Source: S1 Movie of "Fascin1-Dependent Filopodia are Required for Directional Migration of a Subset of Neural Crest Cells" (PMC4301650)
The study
The authors make zebrafish mutants in fascin1a, which encodes an actin-bundling protein linked to filopodia (thin, finger-like cell protrusions) in other systems. They ask whether neural crest cells need filopodia to migrate in the right direction.

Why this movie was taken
It is the normal reference, to be compared with a matching movie of a mutant lacking both maternal and zygotic fascin1a. It shows a live Tg(sox10:rfpmb) embryo without the mutation, about 26 hours post fertilization, in lateral view at cranial neural crest stream 2. The single grey channel is membrane-bound RFP in sox10-expressing neural crest cells, so it outlines cells and their protrusions; unlabelled tissue is dark. Single panel, confocal z-stacks, 60X water objective, embryo held in agarose. The methods give one stack every 4 min for one hour; the file has 15 frames. No clock or scale bar is visible in the frames supplied.

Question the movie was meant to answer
What do the membrane and protrusions of normal neural crest cells look like at the leading edge of the stream, and how, if at all, do they change over time?

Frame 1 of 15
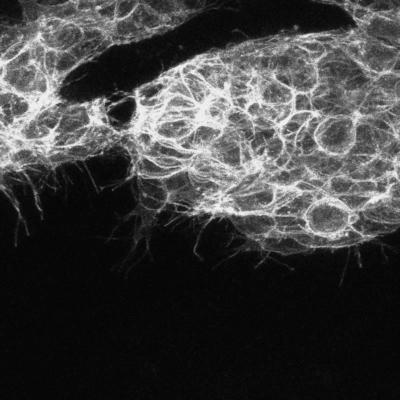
Cranial neural crest cells leave the dorsal neural tube and migrate ventrally in separate streams; in zebrafish, stream 2 populates the second pharyngeal arch. They move as a loose collective, and cells at the front meet tissue ahead that may carry guidance cues and matrix. Two kinds of actin protrusion could serve them there: broad, branched-actin lamellipodia, and filopodia, whose parallel filaments are bundled by proteins such as Fascin1. This normal embryo sets the baseline for asking whether directed migration needs filopodia.

The stream is already a dense, cohesive population, its cells packed membrane to membrane, with the strongest membrane RFP where several membranes meet or overlap in depth. Polarity shows at the free margin, presumably the leading edge: cells there send many thin, sometimes bent or forked filopodia into the unlabelled tissue, some about as long as a cell body or longer, while the margin along the dark gap on the opposite side is nearly smooth. One fainter cell reaches out on a broader base that splits into fine processes, so filopodia may coexist with wider protrusions. Two smoothly rounded cells, one of them at the front, may be preparing to divide, but without a DNA marker that is a guess. A single frame cannot show whether the filopodia are extending, retracting or stable.

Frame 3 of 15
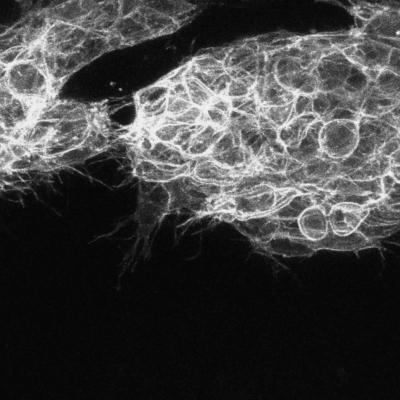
The front is rebuilding its filopodia while one of its cells divides. Over about 8 minutes, the long filopodia at the two ends of the visible margin disappear or are replaced by shorter, differently angled ones. Not all turn over: ahead of the junction with the neighbouring cell group, a long filopodium from each side seems to meet tip to tip, and this V-shaped bridge is seen at every stack, as if contact stabilizes it. The fainter, broad-based cell keeps its forward reach, with finer branches spreading ahead and to the side. Filopodia are therefore dynamic, probably because bundled actin keeps assembling at their tips and being dismantled or pulled back; at 4 minutes per stack, most cannot be followed singly. The margin itself barely advances, so probing is faster than net migration.

The rounded front cell was indeed mitotic: it stayed single through the first 4 minutes, then split into two rounded daughters lying roughly along the margin. The daughter with the tapered outline may be starting to respread. Both stay within the stream, so division adds cells at the front without opening a visible break. The deeper rounded cell remains undivided, so its state is unresolved.

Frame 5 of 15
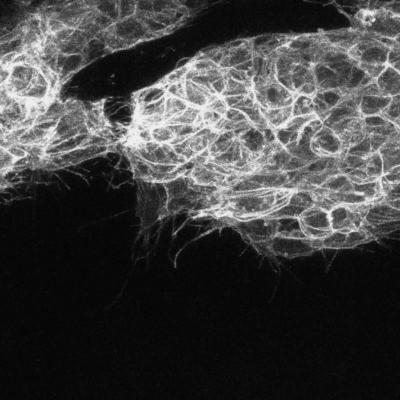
Mitosis in the deeper rounded cell is now confirmed: it split into two round daughters within about 4 minutes, and 4 minutes later only one keeps a distinct, smaller round outline. The other has probably flattened among its neighbours, although a shift in depth could also hide it. The front daughters stay paired and press together along a straighter interface with stronger membrane RFP, consistent with renewed adhesion or with membrane folded at the former cleavage site. Neither division opens a visible hole in the stream.

The leading edge keeps exchanging filopodia. A long, curved process now extends from the margin beside the broad-based cell, where shorter ones stood before, and a very thin one reaches well beyond that cell's branched front. Other fine processes now project further ahead of the dividing pair. Filopodia thus lengthen by a large part of a cell body within minutes, probably through actin polymerization at their tips, while the margin hardly advances. Reach alone is evidently not translocation.

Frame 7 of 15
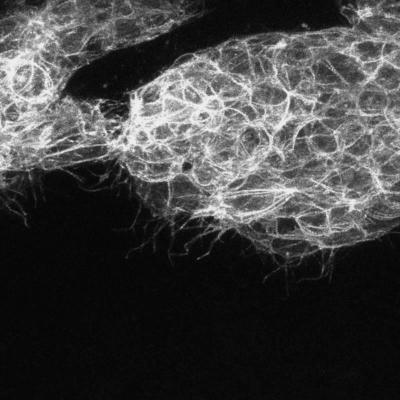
The broad-based cell gives up its forward reach, while its neighbours go on replacing filopodia. The very thin process ahead of it persists for about 4 minutes, then is gone by 8. Its long, streaked fringe, mainly on the flank facing the neighbouring group, draws back by about three-quarters of a rounded cell's diameter, leaving a more compact front edged with several kinked filopodia. The stream's margin elsewhere holds its place, so one protrusion is being withdrawn, probably as its actin is dismantled or pulled in; the stream is not retreating. Ahead of the divided pair, new filopodia extend and bend sharply near their ends. The kinks may mark contact with matrix or unlabelled cells, or buckling during retraction; membrane RFP cannot distinguish these.

Both front daughters are flattening along the margin, still joined at a shared interface, as expected when the rounded mitotic cortex relaxes and adhesion returns. The deeper daughter also looks larger and less sharply outlined, consistent with respreading. Just behind the broad-based cell, a small opening appears between cells.

The neighbouring cell group also extends filopodia into the space ahead, and thin strands cross the small gap between it and the stream. Filopodia may therefore serve cell-cell contact as well as probing, though overlap in depth could mimic some crossings.

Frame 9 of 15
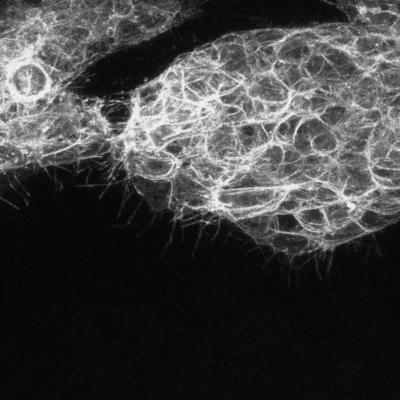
The leading cells now hold a fringe of shorter, straighter filopodia. Within about 4 minutes, most of the long, kinked ones ahead of the broad-based cell and the divided pair were gone or shortened; 4 minutes later, fine, mostly straight processes project outward there. Kinked filopodia there are thus not lasting anchors, though whether individual processes straightened or were replaced is unclear. Ahead of the junction between groups, a bent process spans from one group to the other at 4 minutes; by 8 only the part on the stream's side is clear, so such a bridge, too, is brief. Filopodia also remain on the neighbouring group, and short ones show further along the margin. The front still hardly advances, so cells are sampling tissue without committing to a step.

Behind the edge, cells nearly close the small opening in the stream: it narrows to a slit, then shrinks further, probably as neighbours spread and adhere. The front daughters keep their shared interface, and strands still span the gap between groups. In the neighbouring group, a round cell gains a sharper outline, perhaps through mitotic rounding, but overlapping membranes leave this uncertain.

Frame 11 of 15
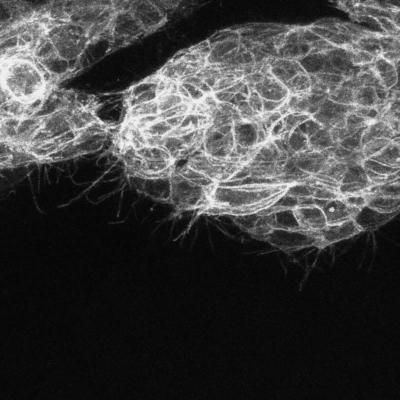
The leading cells keep remodelling their filopodia, but some now outlast a single sampling step. One long process beside the junction with the neighbouring group, and another from the most advanced part of the stream, are both seen 4 minutes apart with similar reach, suggesting that bundled actin or contact ahead stabilizes some filopodia while others turn over. Beside the broad-based cell, a thicker, forked process forms where several membranes converge, while that cell's faint forward sheet draws back slightly. Protrusion and retraction thus occur side by side, with no clear net advance.

The small opening behind the edge widens again, so its earlier narrowing was temporary; neighbouring cells probably keep adjusting tension and contact. Deeper in the stream, a sharp interface appears between two cells, from division or a shift in depth. The neighbouring group's round cell keeps its bright outline without visibly dividing, so mitosis there remains unproven.

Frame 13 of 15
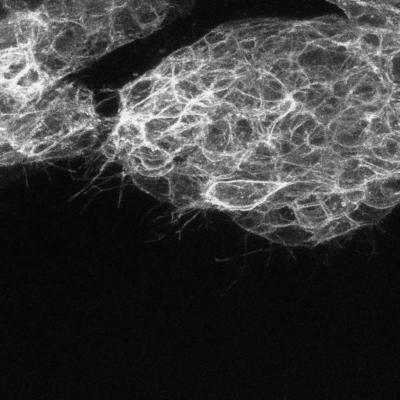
The round cell in the neighbouring group was in mitosis: it is replaced by two compartments within about 4 minutes, and by 8 minutes a bright membrane interface separates the two daughters. This settles the earlier uncertainty. Cells thus keep dividing while others at the edge probe.

Filopodia now differ clearly in lifetime. Two long, nearly straight ones beside the junction between groups keep similar position and reach throughout, consistent with stable actin bundles or anchorage ahead. By contrast, the long process from the stream's most advanced part is gone within 4 minutes; by 8 minutes, very thin, bent processes reach out nearby, one of them longer than a rounded cell. The neighbouring group's long filopodia also shorten or disappear. Fine strands still bridge the gap between groups, probably maintaining contact.

Just behind the margin, an elongated cell keeps roughly its length but looks fuller: the streaks of membrane that ran alongside it fade, leaving a smooth, bright outline. Cortical tension or early mitotic rounding could explain this, as could neighbours sliding off it or a changed depth of view. The margin still makes no clear advance.

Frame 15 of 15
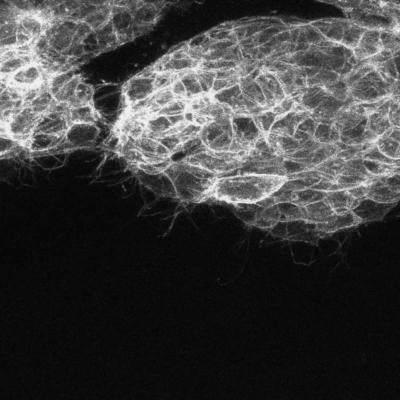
The long filopodia that had persisted beside the junction between groups have now turned over too: within 4 minutes the straight pair gives way to bent processes, and by 8 minutes mostly short, kinked ones remain. Their stability was therefore temporary, probably lasting only while actin bundles or contacts ahead held. Near the stream's most advanced part, by contrast, one very thin filopodium longer than a rounded cell appears to persist at the same base over 8 minutes, its end curling into a hook. Beside it, cells extend new thin processes, and two of these seem to form a loop, perhaps where filopodia touch or cross. Long reach thus fades at one place while it is kept at another.

The bright cell behind the margin stays elongated and undivided, giving no support to mitotic rounding. Strands still span the gap, and a thin membrane edge again seems to link the two groups along their front, consistent with sustained contact.

Over the hour, normal crest cells keep long filopodia at the free edge by continually replacing them, with varied lifetimes, while the margin makes no clear advance. The movie shows active probing but cannot show whether filopodia steer migration; that needs the mutant comparison.

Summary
Cranial neural crest cells migrate as a cohesive group, and actin-driven protrusions let edge cells sample the tissue ahead. Here, membrane RFP shows packed cells with long, thin filopodia along the presumed leading margin from the start. By 8 minutes many had been replaced. At 16 minutes edge cells carried long, curved processes, and one broad-based, branched protrusion still reached ahead; by 24 minutes that protrusion had drawn back by about three-quarters of a rounded cell's diameter, and its long reach was not rebuilt. By 32 minutes mostly shorter, straighter filopodia stood there. From about 40 to 48 minutes a few long ones persisted beside the junction with the neighbouring group, but by 56 minutes they had given way to short, bent ones. Meanwhile a very thin one near the most advanced part appeared to last from 48 to 56 minutes, and looped processes formed beside it.

Three cells divided: one at the front by 8 minutes, one deeper by about 12, and one in the neighbouring group by about 44. The stream stayed cohesive throughout, apart from a small opening behind the edge that widened and narrowed. The margin made no clear advance: it and the margin along the dark gap shifted together, away from the tissue ahead, by less than half a rounded cell's diameter, so whole-embryo drift probably explains most of the movement.

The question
Normal leading crest cells carry many thin filopodia, straight, kinked or forked, some longer than a rounded cell, alongside one clear broader protrusion in the first part of the movie. They lose and replace most filopodia within minutes, although a few persist for 8 minutes or so, and the edge remains filopodial to the end. Frames 1, 5, 9, 11, 13 and 15 show this best.

The movie answers the descriptive question clearly for form and turnover, but only partly for dynamics: at 4 minutes per stack, extension rates, short lifetimes and individual identities are uncertain. One embryo with little net advance cannot show whether filopodia guide migration or require Fascin1a; that needs the mutant comparison and more embryos.

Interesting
1. Filopodia crowd the presumed leading margin, whereas the margin along the opposite dark gap stays almost smooth. Cells may polarize protrusion toward cues or suitable matrix, or the gap may offer no substrate; it may hold the unlabelled first endodermal pouch, which lies beside second-arch crest at this stage [PMC479042]. The asymmetry is clear; its cause is unknown. Labelling endoderm, matrix and surrounding tissue, or displacing a candidate cue, would test it.

2. Fine strands span the small opening between the two cell groups throughout the sampled hour, and longer filopodia sometimes bridge the groups ahead of their junction, as a V over the first 8 minutes and again at about 28 minutes. They could maintain contact or transmit tension, or the strands could be remnants of separating cells. I am fairly sure the strands recur, but not that they are the same ones or truly join both groups. Mosaic two-colour membrane labelling, a cadherin reporter and laser cutting would help.

3. Cells round and divide without visibly breaking the stream, and the front daughters stay adjacent. Division may supply cells while adhesion preserves cohesion. The divisions are convincing; retained adhesion is inferred. Histone and adhesion reporters with faster imaging could test this, and could show whether mitotic cells withdraw their filopodia.

